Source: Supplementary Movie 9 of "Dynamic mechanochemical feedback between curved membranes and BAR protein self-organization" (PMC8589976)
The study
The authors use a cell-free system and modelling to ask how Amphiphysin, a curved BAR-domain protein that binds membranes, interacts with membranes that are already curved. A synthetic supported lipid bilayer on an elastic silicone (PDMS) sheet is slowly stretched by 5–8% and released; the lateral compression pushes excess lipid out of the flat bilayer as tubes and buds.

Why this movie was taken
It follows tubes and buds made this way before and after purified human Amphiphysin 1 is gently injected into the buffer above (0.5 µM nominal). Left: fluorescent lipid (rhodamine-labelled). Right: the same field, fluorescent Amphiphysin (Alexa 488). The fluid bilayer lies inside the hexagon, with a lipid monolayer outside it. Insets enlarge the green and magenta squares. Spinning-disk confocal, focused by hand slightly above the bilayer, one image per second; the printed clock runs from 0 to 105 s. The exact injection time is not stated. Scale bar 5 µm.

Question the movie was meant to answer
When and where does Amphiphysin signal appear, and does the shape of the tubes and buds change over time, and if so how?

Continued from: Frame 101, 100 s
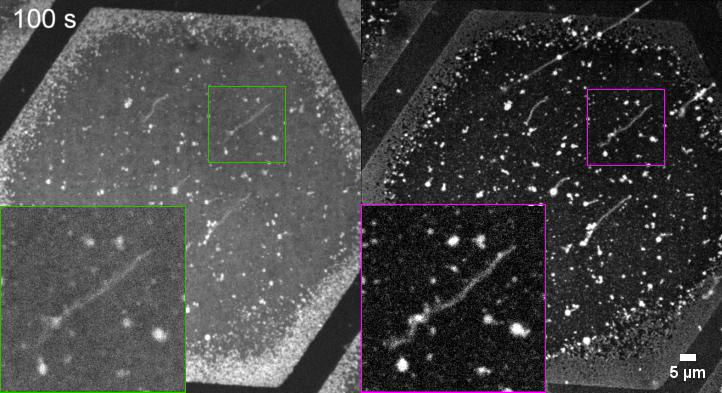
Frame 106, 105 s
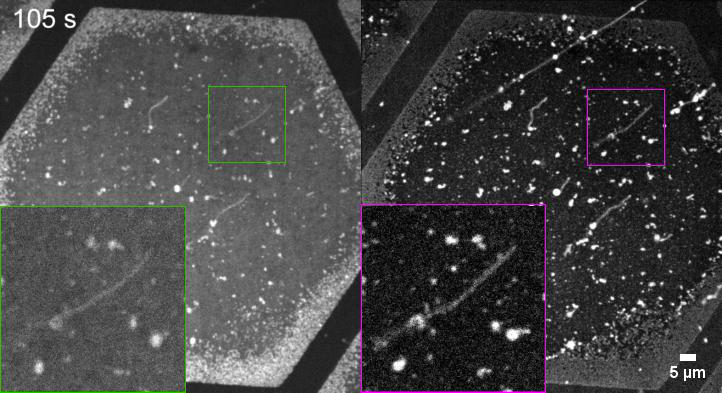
Amphiphysin-coated membrane ends the movie as flexible tubes alongside unconverted buds, with no clear further elongation. In the enlarged region, the long tube keeps its upper end and bends gently; its lower segment nearly vanishes at 102 s and returns, reaching the inset's edge by 104 s, so focus probably explains the apparent gain. A bright knot on the tube stays put in both channels while the tip swings, as neighbouring buds lying beneath it would, although a branch is possible.

The tailed bud left of centre still has its round head, and the short-tailed bud in the enlarged region only swivels. The tube to the left of this region bends into a hook, again without visible stiffening. The beaded thread extends and sharpens along the same line, again with faint lipid in register, which supports a coated membrane filament.

Overall, Amphiphysin signal appeared first on pre-curved membrane, short tails followed on a few buds within one or two seconds, and these lengthened steadily for about 40 s until several buds had become tubes. This order fits curvature-favoured binding followed by remodelling as protein accumulates, though without a protein-free control in this movie, causation is inferred.

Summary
Lateral compression has pushed excess lipid out of the flat bilayer, leaving round buds and flexible tubes on it. From 0 to 19 s these carry no detectable Amphiphysin; tubes swing and bend while most buds stay put. Injection is marked from 16 s, and the protein channel saturates at 20–21 s, probably from stray light or a detector artefact. At 22 s Amphiphysin marks many buds and tubes while the flat bilayer stays nearly as dark as the lipid-free gap, which fits binding favoured by curvature. Within one or two seconds a round bud in the enlarged region moves off its resting place on a short tail, and a large central bud soon shows one too. These stalks then lengthen steadily while their heads shrink. The enlarged one spans about 4 µm at 26–32 s, 8–9 µm at 45 s and about 14 µm at 58 s, when its head is gone; it levels off near 20 µm from about 65 s. The central bud keeps its head until nearly 70 s, and a third bud puts out a tail from about 37 s. Most buds remain compact. Bound Amphiphysin probably draws stored bud lipid into narrower tubes, perhaps stopping when that lipid runs out or membrane tension balances the pull.

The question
The movie answers this largely. Amphiphysin signal is absent at 0–19 s and first resolvable at 22 s, on buds and tubes rather than the flat bilayer. Exact onset is hidden by saturation at 20–21 s, and stacked membrane could exaggerate the preference. Shape does change, gradually rather than suddenly: tails are seen from 23–24 s, clear lengthening from about 33 s, headless tubes at 58–72 s, and stable lengths to 105 s, in both channels. The change is uneven, since most buds stay round. Focus drift and tilting limit length measurements, most of all for the first tails. This movie has no protein-free control and cannot by itself prove cause, but in the study's lipid-only movie (Supplementary Movie 3) tubes instead shorten into round buds over minutes, the opposite direction.

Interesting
Neighbouring buds differ in fate and timing: some become tubes, one still has its head and a short tail at the end, and most stay round. Conversion may need an open neck, enough bound protein or low local tension. I am fairly sure of the unevenness, not the cause. Bleaching the lipid of single buds and watching for recovery would test neck connection; protein per lipid could be compared between fates.

Coated tubes still bend within a second, even after elongation. Coverage may be incomplete, or the scaffold flexible. I am confident of the bending; unchanged stiffness is unproven. Faster imaging of thermal fluctuations at several protein concentrations, with and without Amphiphysin, would measure it.

Late in the movie (58 to 105 s), the speckled margin and outer monolayer carry a diffuse Amphiphysin haze that the flat bilayer largely lacks. Above the lipid-free gap, the margin's haze is several times that of the flat bilayer, more than its extra lipid explains. Lipid-packing defects or exposed silicone might capture protein there. I am only moderately sure, because focus and background contribute. A buffer wash, an amphipathic-helix mutant and a non-binding fluorescent protein would separate these possibilities.

